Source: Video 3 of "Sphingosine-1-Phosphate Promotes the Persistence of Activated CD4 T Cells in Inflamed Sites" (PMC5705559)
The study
The authors inject activated CD4 T cells directly into the ear pinnae of mice given PBS or LPS (to cause acute inflammation), and ask which signals govern the cells' behaviour and persistence there. They count cells by flow cytometry and film them by two-photon microscopy in anaesthetised mice.

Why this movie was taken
It belongs to a pair comparing T cells pre-treated with vehicle or with FTY720, a drug acting on sphingosine-1-phosphate receptors. By file number and supplementary legend this is the vehicle control; the main text cites Video S3 for FTY720-treated cells, so the treatment is not fully certain. Th1-differentiated DsRed OT-II T cells (red) were injected into an ear given LPS 24 h earlier; imaging was about 6 h after transfer according to the legend (the text gives other times). Blue is collagen, by second harmonic signal. Single panel; printed clock runs from 0 to about 27 min 56 s over 50 frames (about 34 s apart if evenly spaced). Scale bar 50 µm.

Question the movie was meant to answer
How do the transferred T cells behave in the LPS-injected ear over about half an hour, for comparison with the other pre-treatment?

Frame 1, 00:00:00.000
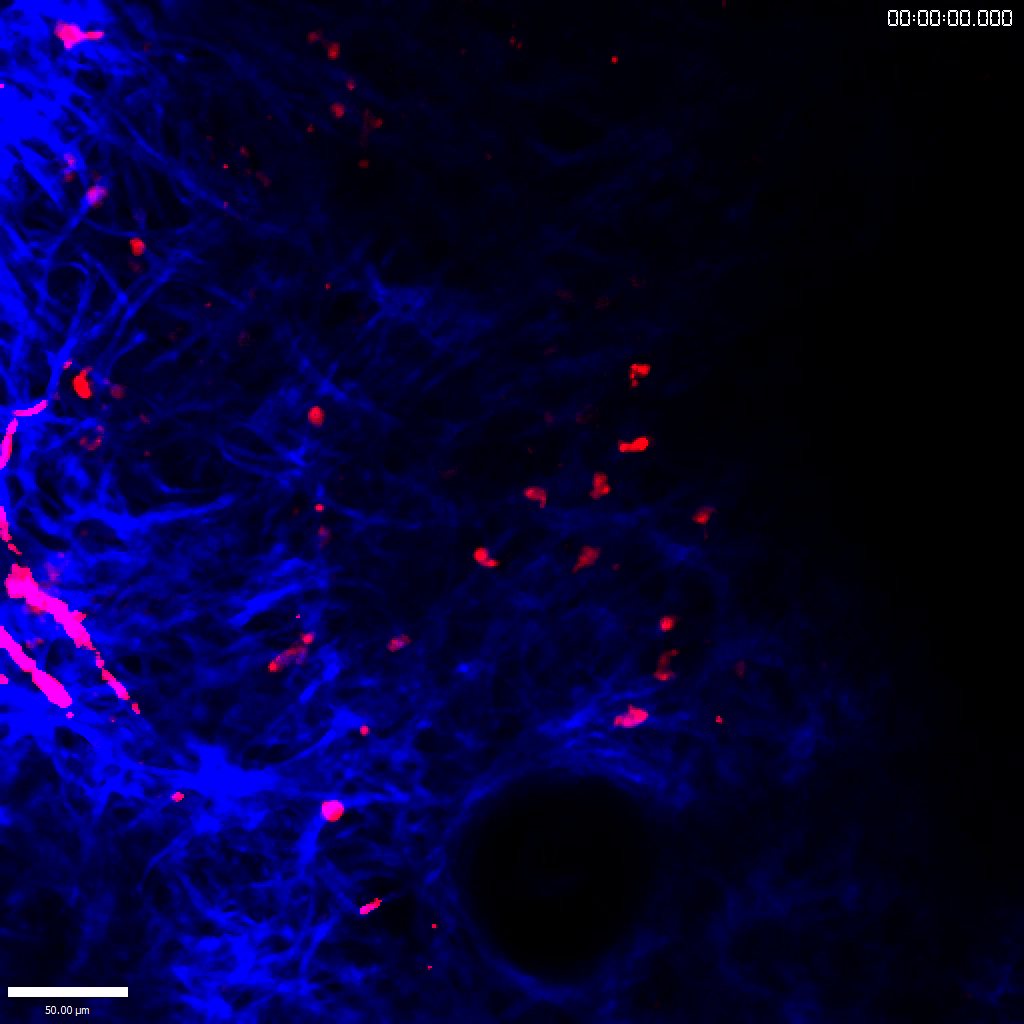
The dermis of an inflamed mouse ear is hosting Th1 cells placed directly into it, so what is tested is how they behave inside tissue, not how they enter from blood. Collagen, seen by its second harmonic signal, forms a mesh of bundles and finer fibres; the collagen-rimmed, cell-free round space about 80 µm across is probably a hair follicle or its gland. Activated T cells normally crawl through such matrix by actin-driven squeezing, steered by chemokines, antigen contacts and fibre layout; in inflamed dermis, Th1 crawling also leans on fibronectin and the integrins that bind it (PMC7393769). What S1P receptors do in tissue is less settled: S1PR1 agonism has been reported to block entry into afferent lymphatics (PMC4761394), while exit from chronically inflamed skin seems largely independent of these receptors (PMC3994085). Here the drug status is not fully certain, and lymphatics are unlabelled, so exit cannot be seen directly.

At the start, the DsRed T cells are scattered singly, with a looser group in the sparse collagen above the follicle. Many are elongated, bent or lobed, shapes that suggest crawling, while others are rounded, as when paused or poorly motile; one frame cannot tell which are moving. Tiny DsRed-channel specks are probably fragments or cells cut by the optical plane. The long, saturated strands, bright in both channels, are too large for T cells; they are probably autofluorescent tissue, but whether hair, vessel or nerve cannot be told.

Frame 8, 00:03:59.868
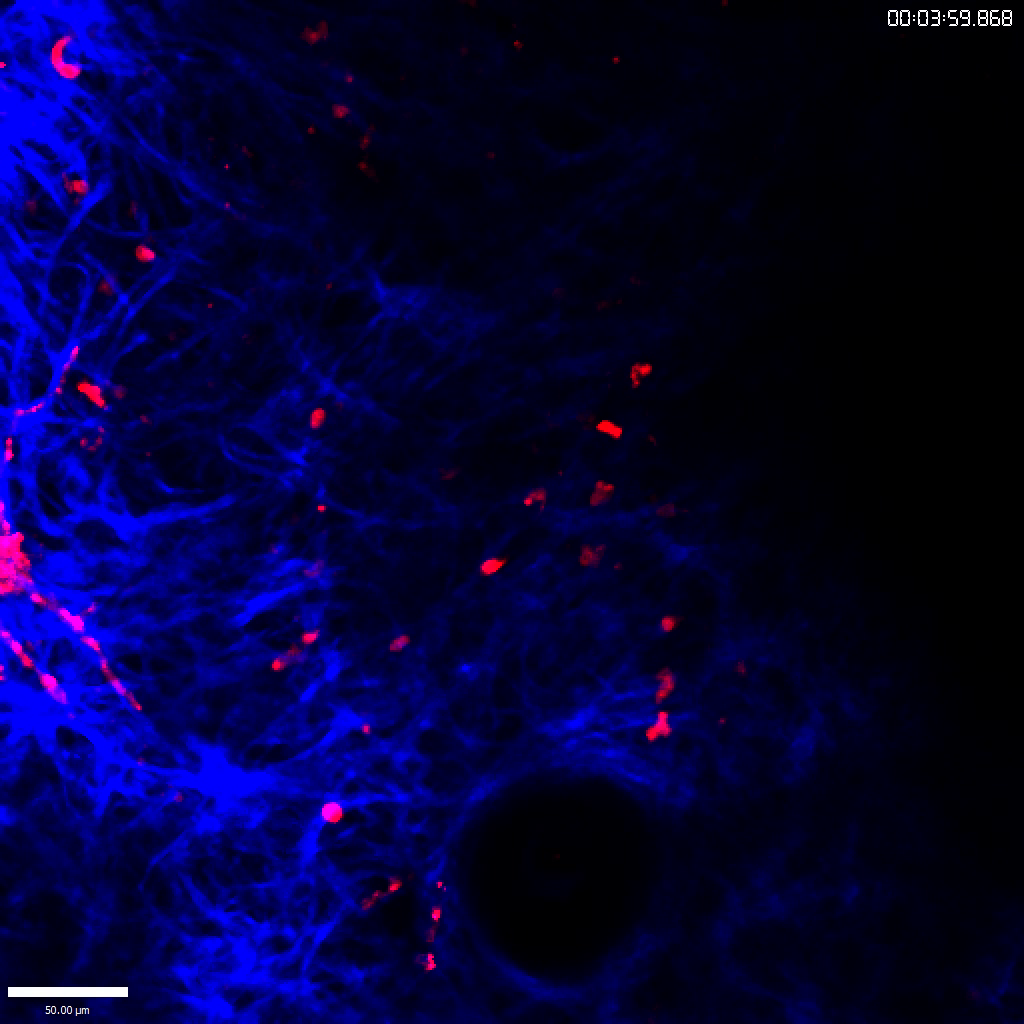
The T cells are alive and motile, but unevenly so: a few crawl while most hold their place, as expected if local stops, adhesions or tight matrix limit migration. In the loose group, one elongated cell advances about 12 µm in four minutes, and the cell at the follicle's upper rim moves about as far, changing from elongated to branched. A dimmer cell at the group's outer edge goes farther, about 16 µm (4 µm/min), stretching along a collagen band and fading, as if the fibres guide it while its depth changes. The cell deep in the dense collagen bends into a crescent while shifting about 10 µm, probably squeezing around fibres.

Several neighbours change outline with little net travel, so their actin cortex is probably active without productive traction. The round cell left of the follicle also stays put, though it lengthens for about a minute near the start; it may be arrested, poorly adherent or dying.

The bright strands dim and become beaded, while those near the follicle and a segment beside the dense collagen flare within 34 s before fading. T cells and collagen hold steady, so a change in laser power or focus is unlikely; the strands branch, which argues against hair, but their identity remains unclear.

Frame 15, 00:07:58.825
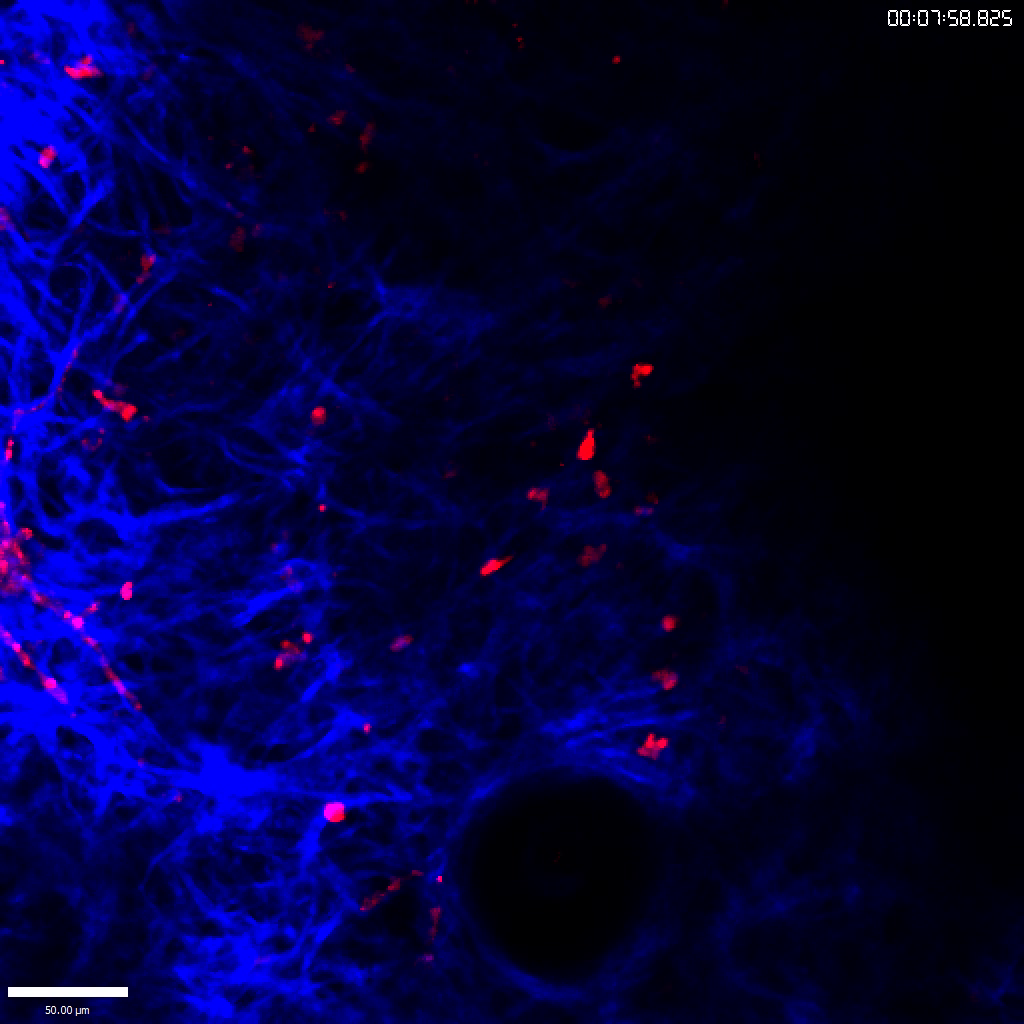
The T cells keep crawling in the same uneven way, by reshaping and re-aiming in place rather than by sustained runs. The fastest traced cell, within the dense collagen, moves about 17 µm in four minutes, roughly 4 µm/min. The mobile cell of the loose group holds its place at first, then swings round and advances about 12 µm toward the follicle with a broad end leading and a tapered tail, suggesting repolarization. The dim cell at the group's edge slips some 10 µm farther along its collagen band, now seen only as two faint pieces, so it is probably partly out of plane. The crescent-shaped cell straightens as it shifts, while another cell pivots and stretches into two lobes joined by a narrow waist, probably squeezing through a matrix gap.

Most neighbours remain anchored. One sprouts a pointed process without travelling, and the bright rounded cell beside the follicle lengthens only momentarily, which says little about whether it is healthy. A compact bright body flares at the end of a beaded side branch of the strands and does not move, so it is probably part of that structure rather than a T cell. The strands keep their layout while dimming, as fixed tissue would.

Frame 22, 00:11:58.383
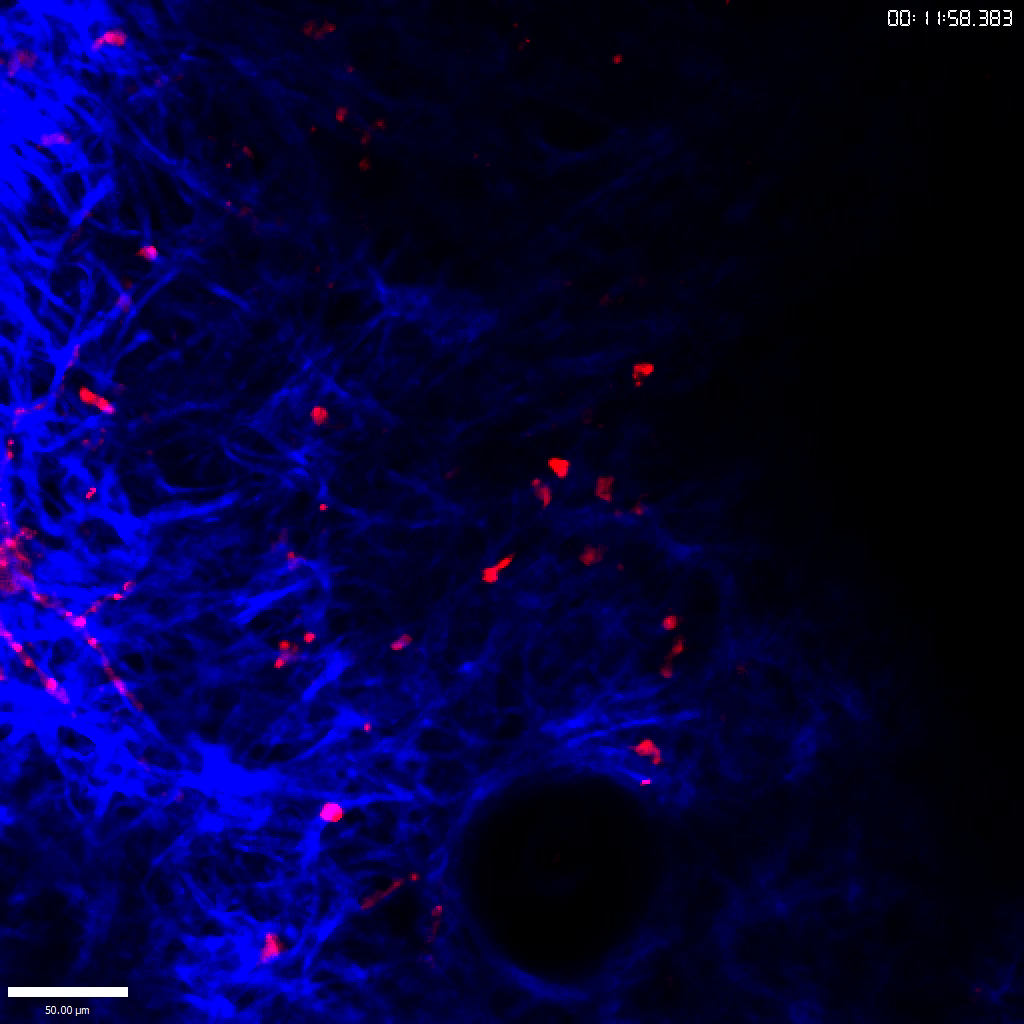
The T cells remain alive and motile, still in short, locally redirected moves. The mobile cell of the loose group travels about 15 µm (near 4 µm/min), passing from teardrop to broad and lobed as it closes on a dimmer neighbour; contact is not evident. A cell in the dense collagen first lingers, then covers most of its roughly 17 µm late in the interval, so stop-and-go migration lowers its average speed. The narrow-waisted cell gathers into one lobe, then stretches back the opposite way, suggesting a reversed front rather than completed passage through a gap.

Anchored cells also keep cycling their cortex: one above the follicle retracts its tail, rounds up, forks and extends again with almost no net travel. The faint cell on the collagen band slows, and late in the interval a small piece of it lies about 10 µm ahead, close to an anchored member of the group, probably an advancing front. The bright round cell stays put. A new cell near the lower collagen probably entered from another depth.

The body at the tip of the strands' side branch dims in place, as the strands did, which supports its being part of them. Nerve or vessel is possible.

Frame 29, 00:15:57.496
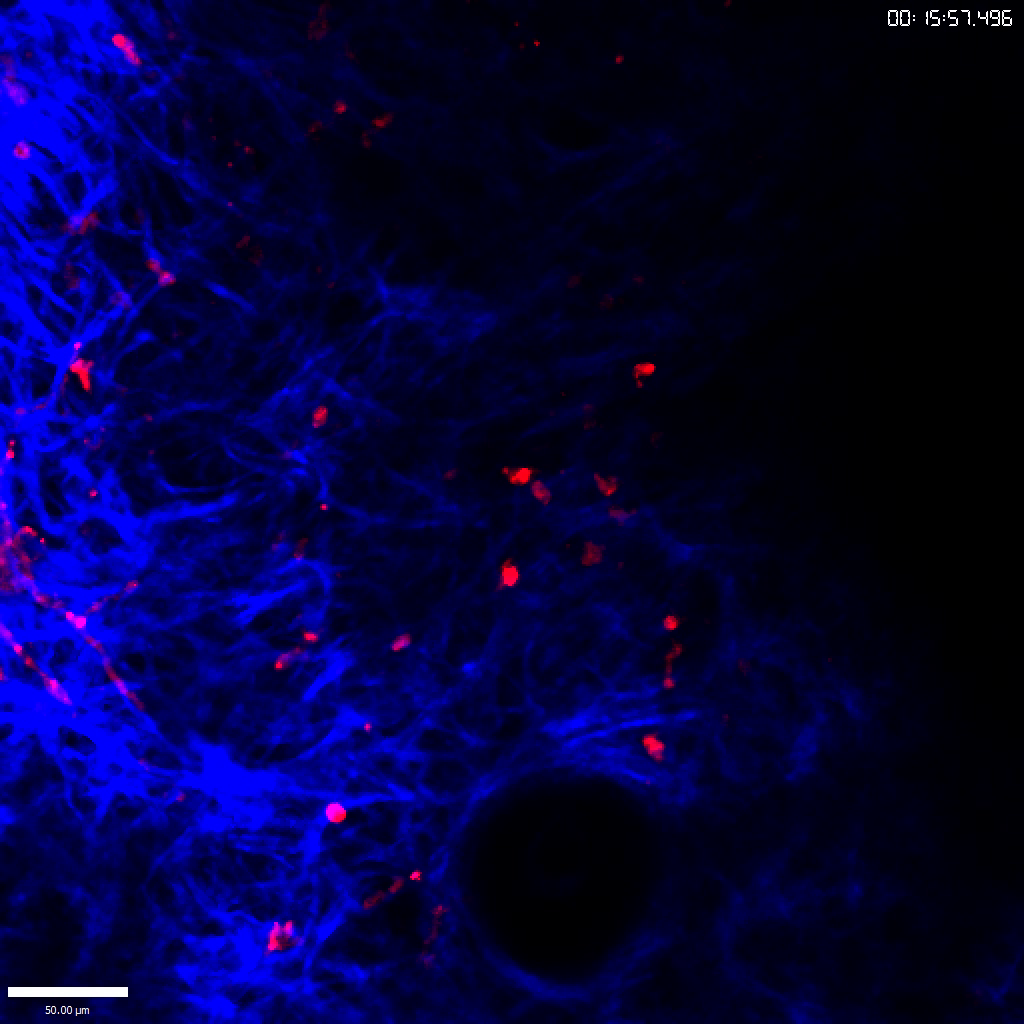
The T cells alternate pauses with short bursts, so their modest average pace partly reflects time spent stopped; T cells in inflamed lung also switch between confined and nearly straight movement (PMC5647329). The mobile cell of the loose group holds its place for about a minute, stretches sideways and travels roughly 15 µm in just over two minutes (about 6–7 µm/min), passing its dimmer neighbour. The two end nearly touching, but the neighbour barely moves and neither visibly stops because of the other, so any contact is unproven. Meanwhile the faint cell on the collagen band draws together against another, anchored cell of the group and stays at its edge, stopped by it or by the matrix there.

In the dense collagen, a compact cell waits about three minutes, then advances some 10 µm within the last minute or so, drawn out along its path, probably slipping through matrix once a protrusion gains purchase.

A slower neighbour first keeps its long process, then shifts its body a few micrometres to that side as the process shortens, so that process may have been a front rather than a tail. The follicle-rim cell repeatedly forks and regathers with little progress. The bright round cell remains in place, still suggesting arrest or poor viability.

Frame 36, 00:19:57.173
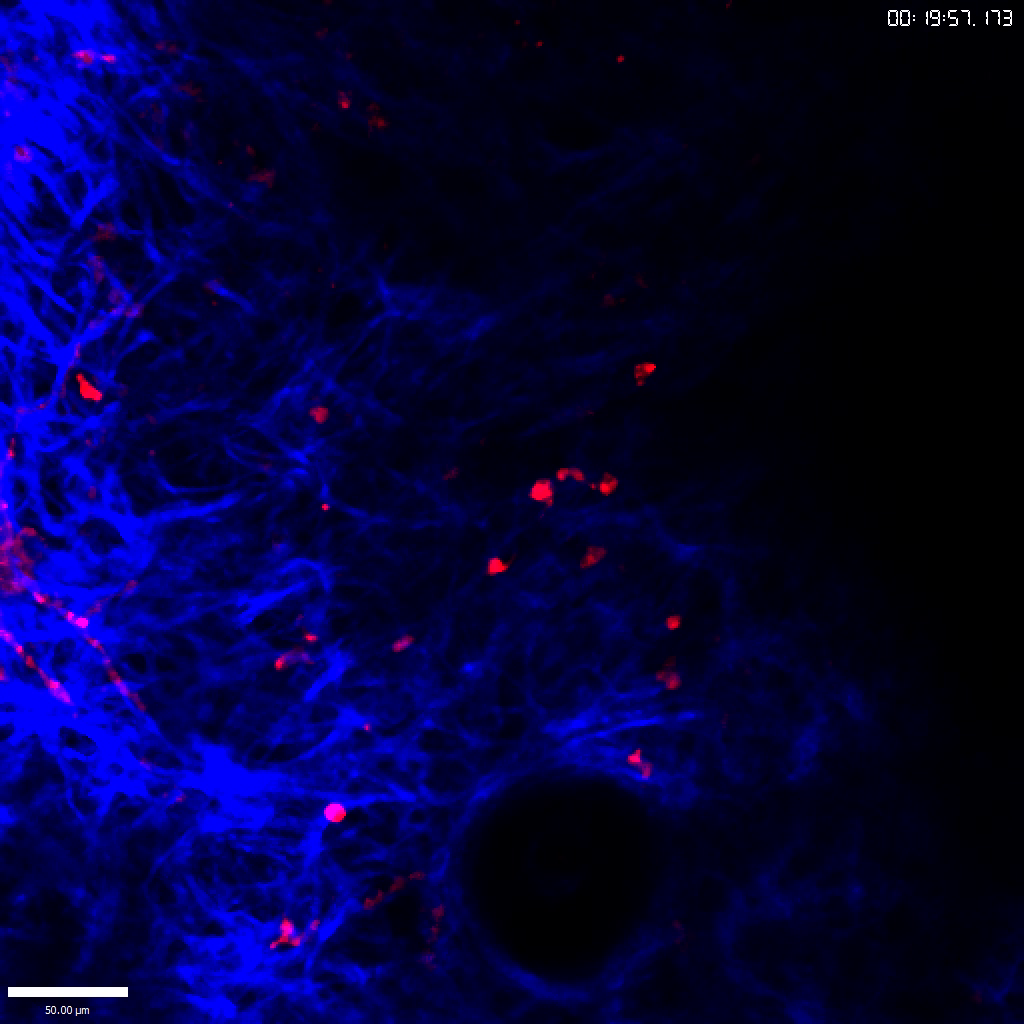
The T cells still crawl in bursts, reshaping between them, and one appears to pass a stationary neighbour. The faint cell lodged against an anchored member of the loose group merges with its outline by about 18 min; a process then emerges on the opposite side, thins to a waist and pulls free as a beaded arc. The simplest reading is that the faint cell squeezed past, covering about 25 µm in under three minutes (near 9 µm/min), though the two could have exchanged places while they overlapped.

The bright mobile cell moves about 10 µm in roughly two minutes onto its dimmer neighbour's position, then rounds up and stays. Their combined signal stays close to the sum of the two, so the neighbour has probably not left but lies against, above or below it.

The bright cell nearer the follicle stretches into two lobes and regathers only about 6 µm away, so protrusion outpaces net travel. The follicle-rim cell, previously stalled, shifts about 9 µm. Deep in the collagen, one cell seems to follow a bundle for about 20 µm while fading, suggesting fibre guidance and a change of depth. The bright round cell remains fixed.

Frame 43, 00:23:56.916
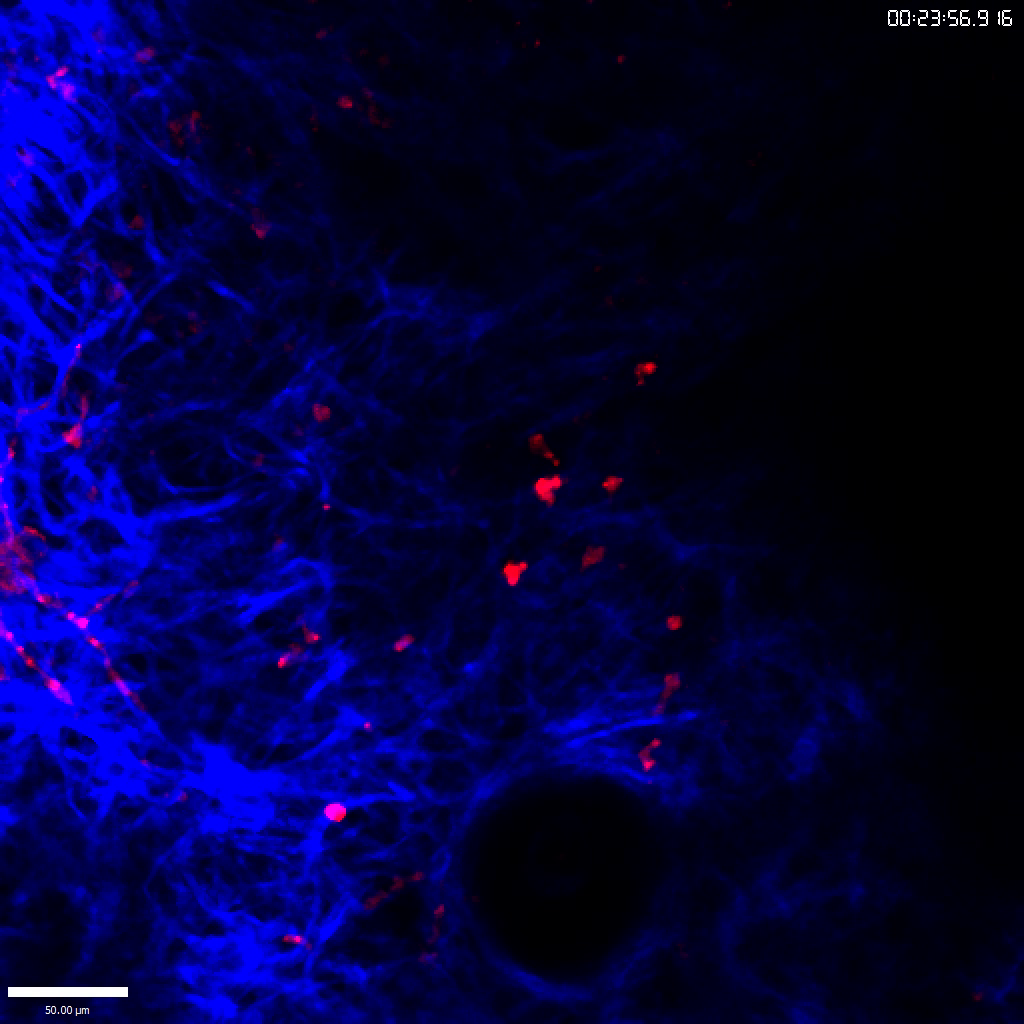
The T cells keep crawling in short cycles, and some moves cancel out. Near the follicle, the bright two-lobed cell sends a process to one side while its body slips the other way, stretches to nearly 20 µm with a thin waist, then gathers at the end where the process lay. Its centre shifts about 9 µm in under two minutes, so the protrusion became the front and the rear followed, probably by actomyosin contraction. Yet it comes to lie where it lay near 16 min, so it is shuttling within one small territory rather than progressing.

The beaded arc rounds up, skirts the stalled bright cell and draws away beyond it as a dimmer body with a tail, some 15 µm off. It is therefore a separate crawling cell, not a protrusion of either neighbour, and passing close to the bright cell did not hold it. The bright cell keeps a dimmer lobe at its edge, probably the overlapped neighbour. In the dense collagen, another cell travels about 20 µm (5 µm/min), trailing a tail and dimming, probably as it changes depth.

The cell above the follicle rim extends a process without relocating. The bright round cell stays fixed, still consistent with arrest.

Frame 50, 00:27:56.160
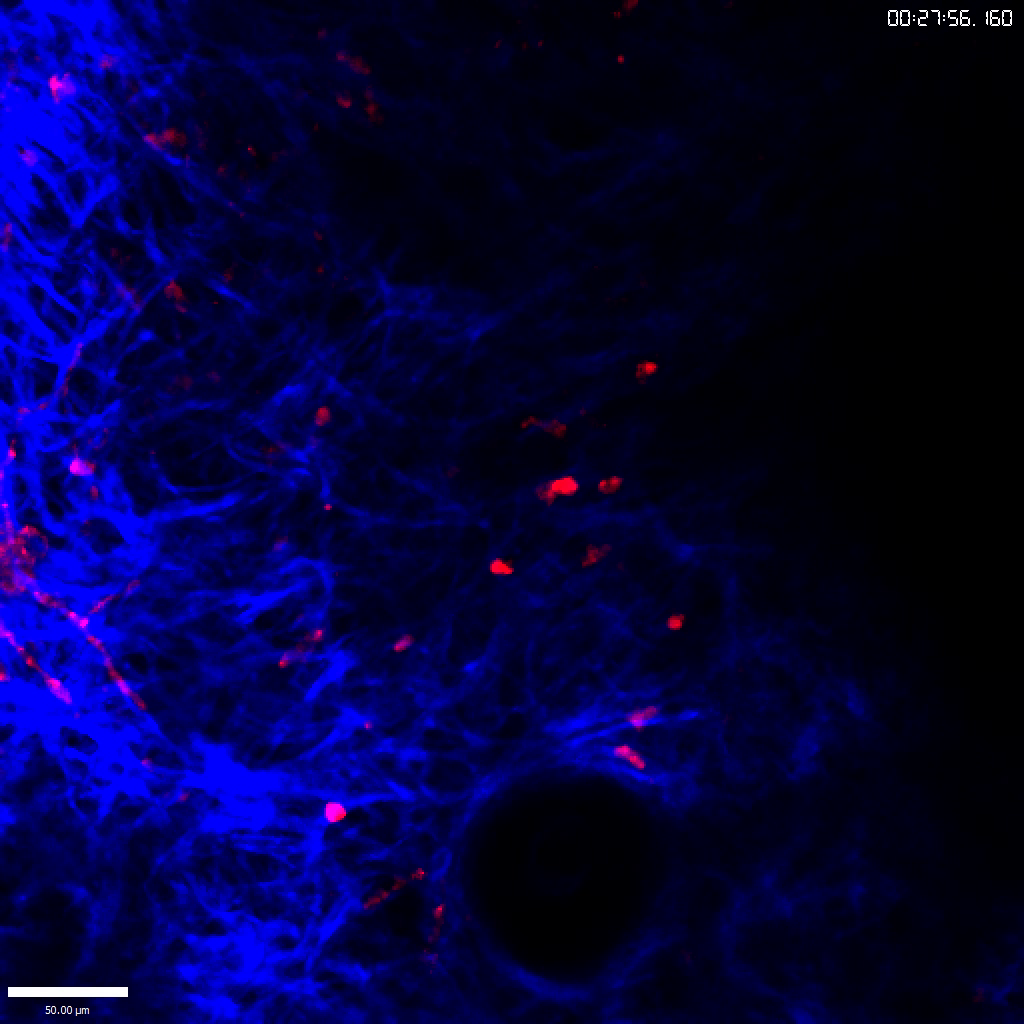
The T cells keep making short, stop-and-go steps, and fibre layout probably guides some of them. Above the follicle, a cell threads the process it had extended toward a collagen bundle, draws out around a narrow waist and pulls its rear after it, shifting about 17 µm in just under three minutes; it then rests lengthwise on the bundle, the clearest completed step near the follicle. Its rim neighbour moves about 8 µm and also flattens along the rim. The bright cell nearby again stretches to a thin waist and regathers, about 6 µm back toward where it lay at 20 min. In the collagen, another cell brightens, travels roughly 14 µm and fades within about three minutes, as expected if it crosses the imaged depth rather than dying.

The former arc cell stretches thin and moves another 9 µm away. The dimmer body now stands out beside the bright cell, and their joint signal has not fallen, so the two have probably stayed overlapped or attached for about ten minutes.

The bright round cell never relocates. Over 28 minutes most cells remain in the dermis, but lost cells cannot be called exits, and any drug effect needs the paired movie.

